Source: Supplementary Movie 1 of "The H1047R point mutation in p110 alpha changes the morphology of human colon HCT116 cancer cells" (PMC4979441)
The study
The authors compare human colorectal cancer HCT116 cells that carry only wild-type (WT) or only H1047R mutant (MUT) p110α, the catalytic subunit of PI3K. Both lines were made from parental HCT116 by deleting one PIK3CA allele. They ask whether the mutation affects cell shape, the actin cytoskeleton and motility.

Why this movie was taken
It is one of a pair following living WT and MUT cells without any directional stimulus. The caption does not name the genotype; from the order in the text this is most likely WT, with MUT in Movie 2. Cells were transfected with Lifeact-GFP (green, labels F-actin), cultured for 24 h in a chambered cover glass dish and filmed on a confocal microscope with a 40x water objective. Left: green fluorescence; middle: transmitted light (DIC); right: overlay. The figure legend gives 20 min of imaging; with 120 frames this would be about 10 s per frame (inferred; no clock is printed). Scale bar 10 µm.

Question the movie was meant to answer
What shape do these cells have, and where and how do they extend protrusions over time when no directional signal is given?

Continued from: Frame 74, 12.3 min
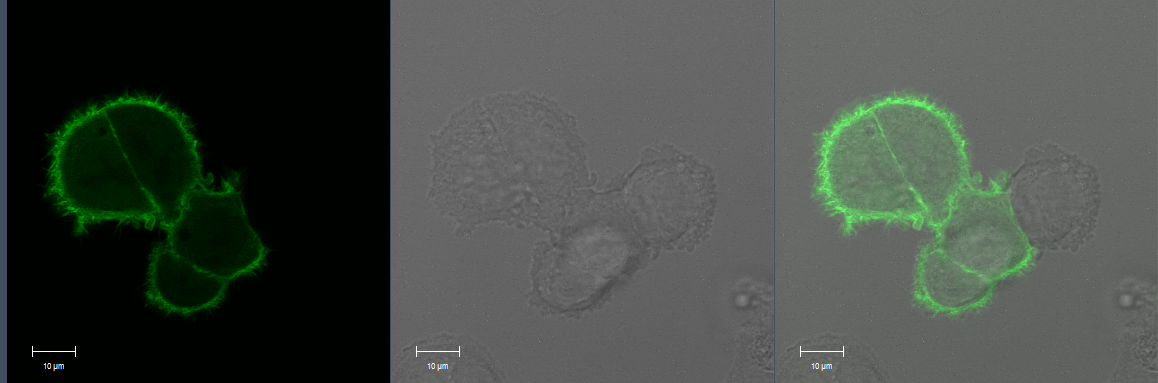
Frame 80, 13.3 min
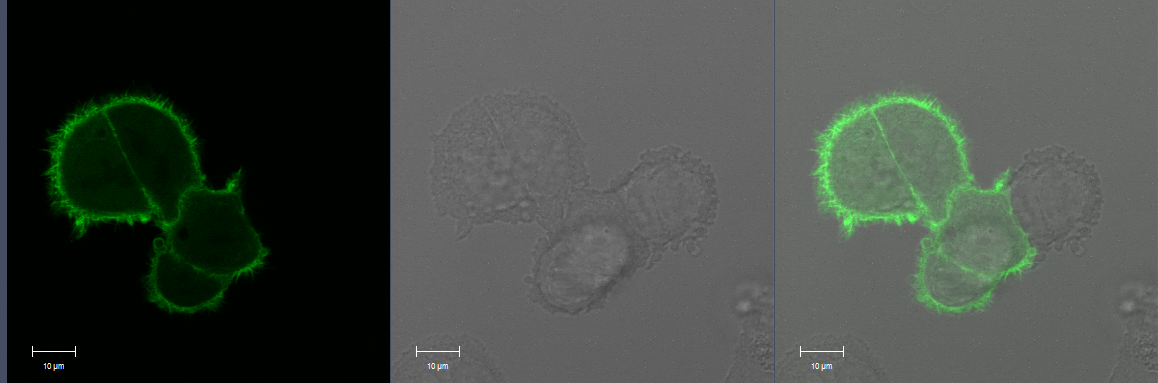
The small cell runs another bleb cycle at the end of its middle-cell contact nearest the large pair. A faint bulge by 12.8 min becomes a rounded, F-actin-rimmed loop by 12.9-13.1 min and a smaller, brighter one at 13.3 min, so cortex reassembly follows expansion within tens of seconds. At the inner end of the large pair's border, two rimmed loops are instead being pulled in: they are clear at 12.4-12.6 min, then compact into dense knobs that flatten by 13.3 min.

The middle cell's upper projection gathers its splayed spikes into a dense tuft by 12.8-12.9 min and narrows to a slanted spike. Its actin is probably bundling or collapsing; the edge beneath never advances. The stalked loop in the notch condenses to a bright knob on the edge of the large pair's right cell by about 12.9-13.1 min, which favours a bleb of that cell. The left cell keeps its lower-edge projection, more than 4 µm tall. The ragged boundary between the middle cell and the large pair becomes a smoother arc, perhaps through closer adhesion or a focus change.

The unlabelled neighbour again shows rounded lower lobes. No front forms.

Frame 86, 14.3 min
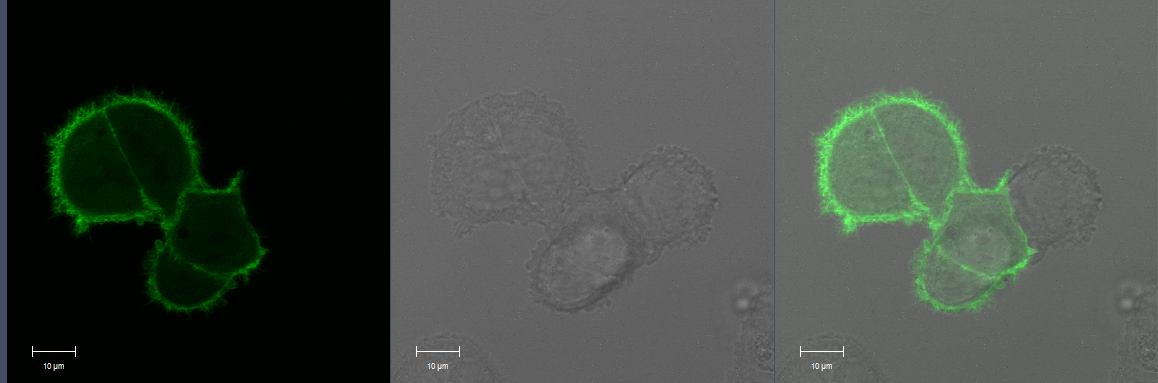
The small cell goes from one bleb to several. Its bleb at the end of the middle-cell contact nearest the large pair shrinks through 13.4-13.6 min and is a compact F-actin spot by 13.8 min. Meanwhile a bleb on its lower free edge gains a clear rim at 13.4-13.6 min. At the outer end of the contact, a pale bulge at 13.8 min is rounded by 14.0 min and rimmed by 14.3 min, with another just below it, and a further pale bulge rises on the free edge at 14.1-14.3 min. Several sites opening within about half a minute suggest that pressure in this cell contributes, as well as shifting weak spots in the cortex.

The middle cell's upper edge changes from a shallow arc to a straighter line by 13.8-14.1 min, and its boundary with the large pair straightens too. Tension between its anchored corners has probably risen; its vacuole stays equally clear in the section, so a large focus shift is unlikely. Its upper projection, about 5 µm tall, thins to a slanted spike without the edge advancing.

Small rimmed loops return at the inner end of the large pair's border by 14.0-14.3 min, while the unlabelled neighbour's lower lobes become finer. No front forms.

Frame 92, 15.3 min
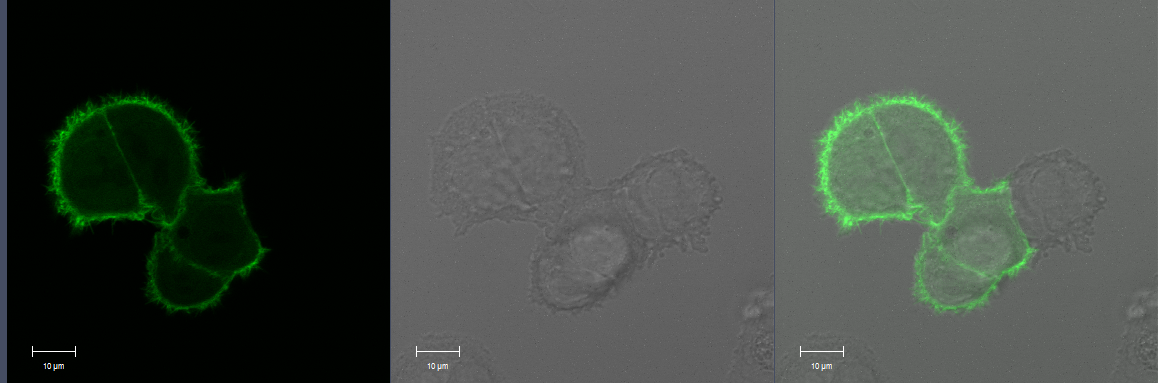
The middle cell lowers its upper projection, which stood nearly 5 µm tall until about 14.6 min, then leans and shortens to a ragged, slanted tuft about 3.5 µm tall by 15.1-15.3 min. Some of its actin has probably disassembled or collapsed back toward the cortex. The projection has outlived the round blebs around it by minutes, yet the edge beneath has not advanced. The left cell's lower-edge projection also persists, 3-4 µm tall. A ruffle or filopodial cluster can therefore last minutes here without becoming a migrating front.

Blebbing continues elsewhere. The F-actin-rimmed loops beneath the left cell of the large pair shrink toward its margin by about 15.0 min, while a thin-rimmed loop opens on the other side of the border's inner end by 15.0-15.3 min, perhaps on the partner cell. The small cell pulls in its outer-end bleb to a bright spot by 15.0 min, but its free edge carries several loops near the large pair, with elongated ones at its upper end from 15.0 min. The unlabelled neighbour regrows prominent lower lobes over the same period, though DIC focus shifts slightly. Cell-cell contacts hold, and no cell spreads.

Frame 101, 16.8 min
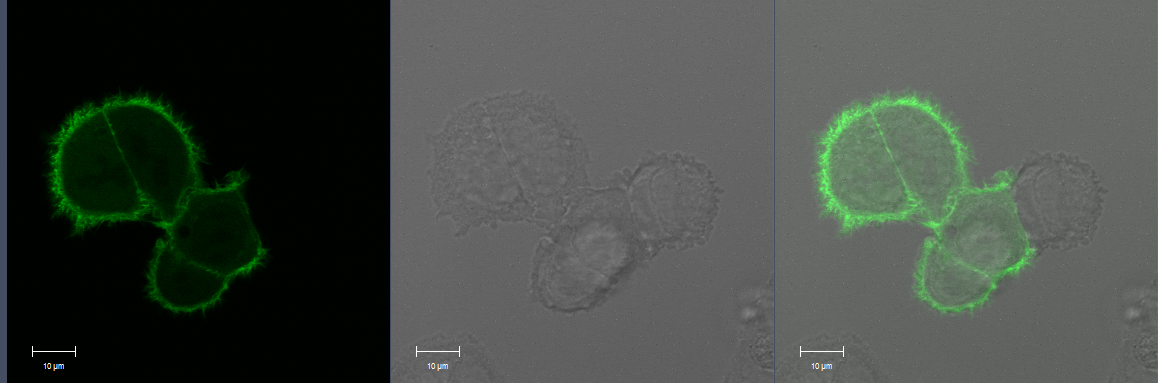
The small cell blebs at both ends of its contact with the middle cell, but out of step. At the outer end, a pale bulge at 15.5 min is an open F-actin-rimmed loop by 15.8 min and shrinks to a knob by 16.1-16.3 min. At the end nearest the large pair, a compact bright spot at 15.8 min is followed by a pale bulge beside it at 16.0 min, a rimmed loop by 16.1 min and a denser knob by 16.8 min. A new bleb beside freshly condensed cortex again suggests local weakness rather than a shared pressure rise.

The middle cell enlarges its upper projection again: the low tuft swells into a small lobe at 15.6-15.8 min and lengthens into a slanted, F-actin-rich finger by 16.1-16.3 min. A faint haze then rises above the finger at 16.3-16.5 min and gains a ragged rim by 16.6-16.8 min, nearly 5 µm tall. Because a pale stage comes before the rim, membrane lifted by pressure or a thin ruffle entering the section fits as well as actin-driven growth.

The unlabelled neighbour carries two large rounded lower lobes at 16.1-16.5 min that become finer by 16.8 min, although DIC focus shifts. Contacts hold, and no front forms.

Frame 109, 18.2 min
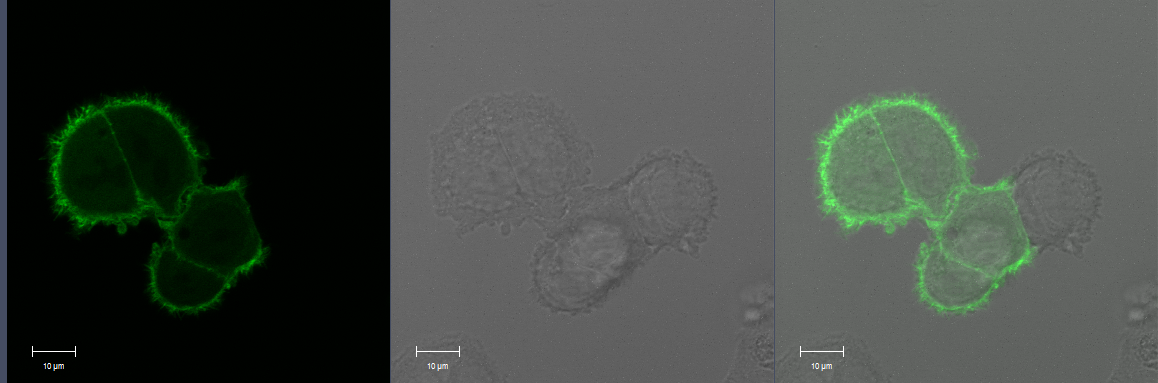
The small cell's freshly condensed cortex gives way again at the end of its middle-cell contact nearest the large pair. A faint bulge appears beside the 16.8 min knob by 17.0-17.3 min, swells into pale, thin-rimmed lobes at 17.5-17.6 min, and is smaller and more F-actin-rich by 18.2 min. At the contact's outer end, a separate bleb is rounded by 17.1-17.3 min and already a bright spot by 18.0 min. Same cell, different timing: local cortical strength probably sets each cycle.

The middle cell lowers its upper projection without losing it. The rimmed lobe becomes a ragged tuft by 17.3 min, then shortens from about 4.5 µm to a spiky remnant just under 3 µm tall at 18.2 min. Regrowth therefore produced another local ruffle, with no clear advance beneath it.

The large pair blebs at new places: rimmed lobes emerge on the left cell's lower edge from 17.8-18.0 min, and a faint bulge rises on the right cell's outer free edge, well away from contacts. The unlabelled neighbour keeps its lower lobes. Contacts hold, and no front forms.

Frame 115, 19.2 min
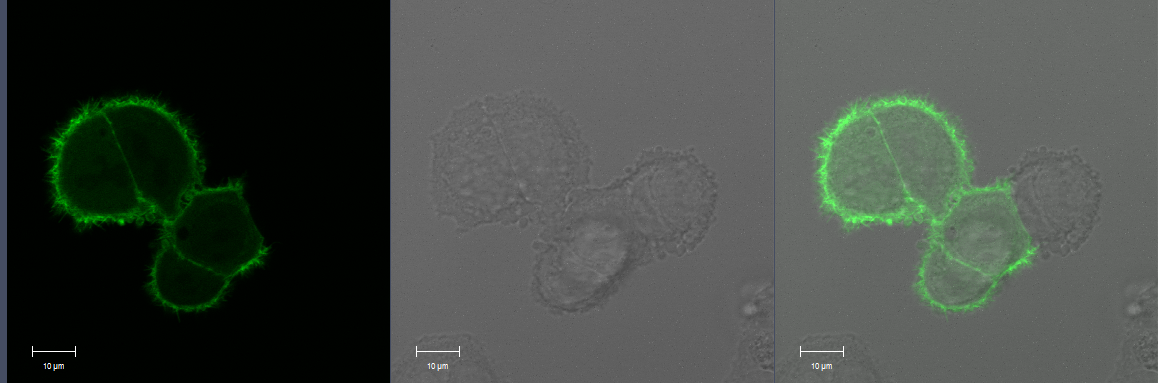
The left cell of the large pair pulls in its lower-edge bleb as F-actin builds up on it. The rimmed loop, still open at 18.3 min, narrows by 18.5 min, is a dense knob at 18.8 min and only a bright spot in the margin by 19.2 min. A faint loop opens beside it at 19.0 min, so one stretch of cortex gives way while its neighbour recovers. The right cell's faint outer bulge gains a ragged rim and shrinks within about 30 seconds, but a small rimmed loop persists just below it, nearer the middle cell.

The small cell's lobes near the large pair also sink back to a spiky edge. The unlabelled neighbour keeps rounded lobes on its lower edge. At the middle cell's upper corner short spikes remain, about 3 µm tall, again without the edge advancing.

After some 19 minutes without a directional signal, these probable WT cells remain rounded and joined, with short-lived blebs, spikes and small ruffles but no lasting front. This movie alone cannot tie that behaviour to p110α genotype.

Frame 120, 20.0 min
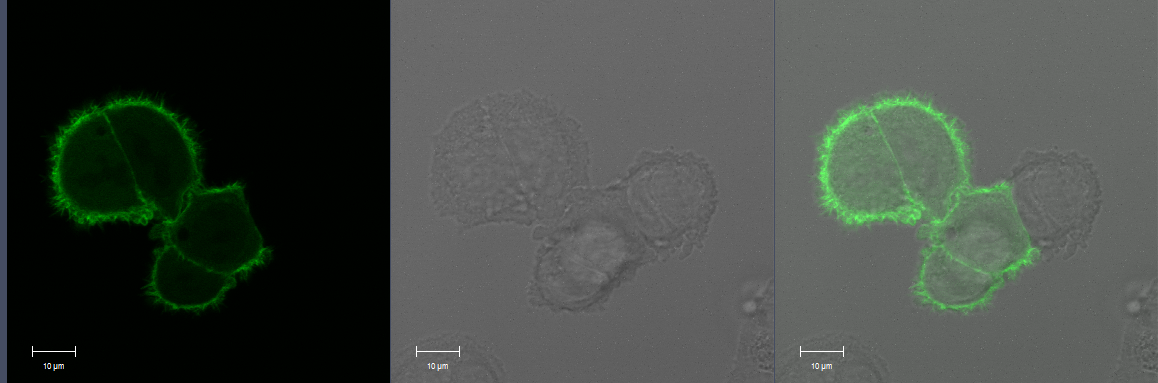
The middle cell blebs on the short free edge facing the large pair, with membrane giving way before much actin has gathered beneath it. A pale bulge appears beside the vacuole at 19.8 min and is larger, with only a faint Lifeact outline, at 20.0 min. Just below, at the end of the small cell's contact, a fainter bulge seen from 19.3 min becomes small and compact by 19.7 min, so neighbouring patches of cortex are again in different phases.

At the inner end of the large pair's border, two F-actin-rimmed loops on the left cell are distinct at 19.3 min, crowd together by 19.7 min and form a denser cluster by 20.0 min, consistent with cortex reassembly and retraction. The small cell also starts a rounded bulge near its contact's outer end by 19.8 min.

The movie ends with contacts intact and blebs still cycling locally. Spikes and the middle cell's corner projections persist, but no cell has spread, migrated or established a front.

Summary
These joined HCT116 cells balance membrane against an F-actin cortex that probably carries myosin tension. Where the cortex fails, cytoplasmic pressure pushes out a bleb; actin then reassembles beneath it, and contraction probably pulls it back. At 0 min the labelled cells are compact, with spikes on their free surfaces and thin, smooth borders between partners. The small cell's first bleb swells to about 3 µm by 0.5 min, is joined by others, and condenses into an F-actin-rich knob by about 1.7 min. Similar cycles recur throughout, mostly near contact ends but also on free edges (5.2-6.1, 11.9 and 13.6 min). Staggered timing mostly favours local weakness over a shared pressure surge, although the small cell opens several blebs together at 13.8-14.3 min. The labelled cells have quieter phases around 4.0 and 8.2 min; the unlabelled neighbour keeps blebbing. The middle cell's upper corner bears a 4-5 µm projection at 0-2 min, loses most of it by 9-10 min, regrows it from 10-11.6 min, lowers it to about 3.5 µm by 15.3 min, raises it again by 16.8 min and keeps a 3 µm remnant. The left cell's lower edge carries a similar projection from about 6 min. At 20.0 min the contacts remain intact and blebs still cycle.

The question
Largely answered for this cluster. Without a directional signal, the labelled cells stay rounded or, in the middle cell, angular where contacts hold it. They extend short spikes around the free surface (0.0, 4.0 and 20.0 min), transient blebs mainly near contact ends (9.6 and 20.0 min) and local ruffles or filopodial clusters at two fixed places, the middle cell's upper corner and the left cell's lower edge (14.3 min). Smooth cell-cell borders show no such spikes. No cell forms a lasting front or broad lamellipodium, and the cluster's centre shifts by only about 0.5 µm. In Movie 2, probably MUT, the two labelled cells are instead elongated and angular, ruffle at their tapered ends and show few round blebs, though their bodies also move little. A related report from HCT116 lines says H1047R changes cell shape and increases filopodia (PMC4720881). That fits Movie 1 as WT, but the genotype is not printed, one optical section may miss basal lamellipodia, and each movie shows only one small group.

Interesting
1. Blebs recur at the inner end of the large pair's border (9.6, 10.6 and 20.0 min) and at both ends of the small cell's contact. These notches are concave, and in Dictyostelium concave regions favour blebs because membrane tension helps detach the cortex (PMC5532237); weak attachment or high contact tension could act here too. Recurrence is clear; the cause is uncertain. Image myosin II and phosphorylated ezrin, then laser-cut the junction.

2. Spiky tufts replace retracted blebs (6.6-7.1 min on the left cell, 11.1 min at the small cell's contact end). The left cell's tuft later lengthens to over 4 µm. Spare membrane may be stored in actin-supported folds for later protrusions. Confidence is moderate for the sequence and low for storage. Combine a membrane dye with fast volumetric imaging, and measure membrane tension while inhibiting Arp2/3 or formins.

3. The middle cell's upper projection returns at the same corner, lasts minutes, and begins pale before it fills with F-actin (11.1-11.6 min), yet its base never clearly advances. Contact geometry may localise assembly while adhesion or tension prevents spreading. Confidence is moderate for persistence and low for mechanism, because a ruffle tilting into the section could look the same. Follow PIP3, Rac and adhesion reporters in volume, then separate the neighbour or inhibit PI3K.

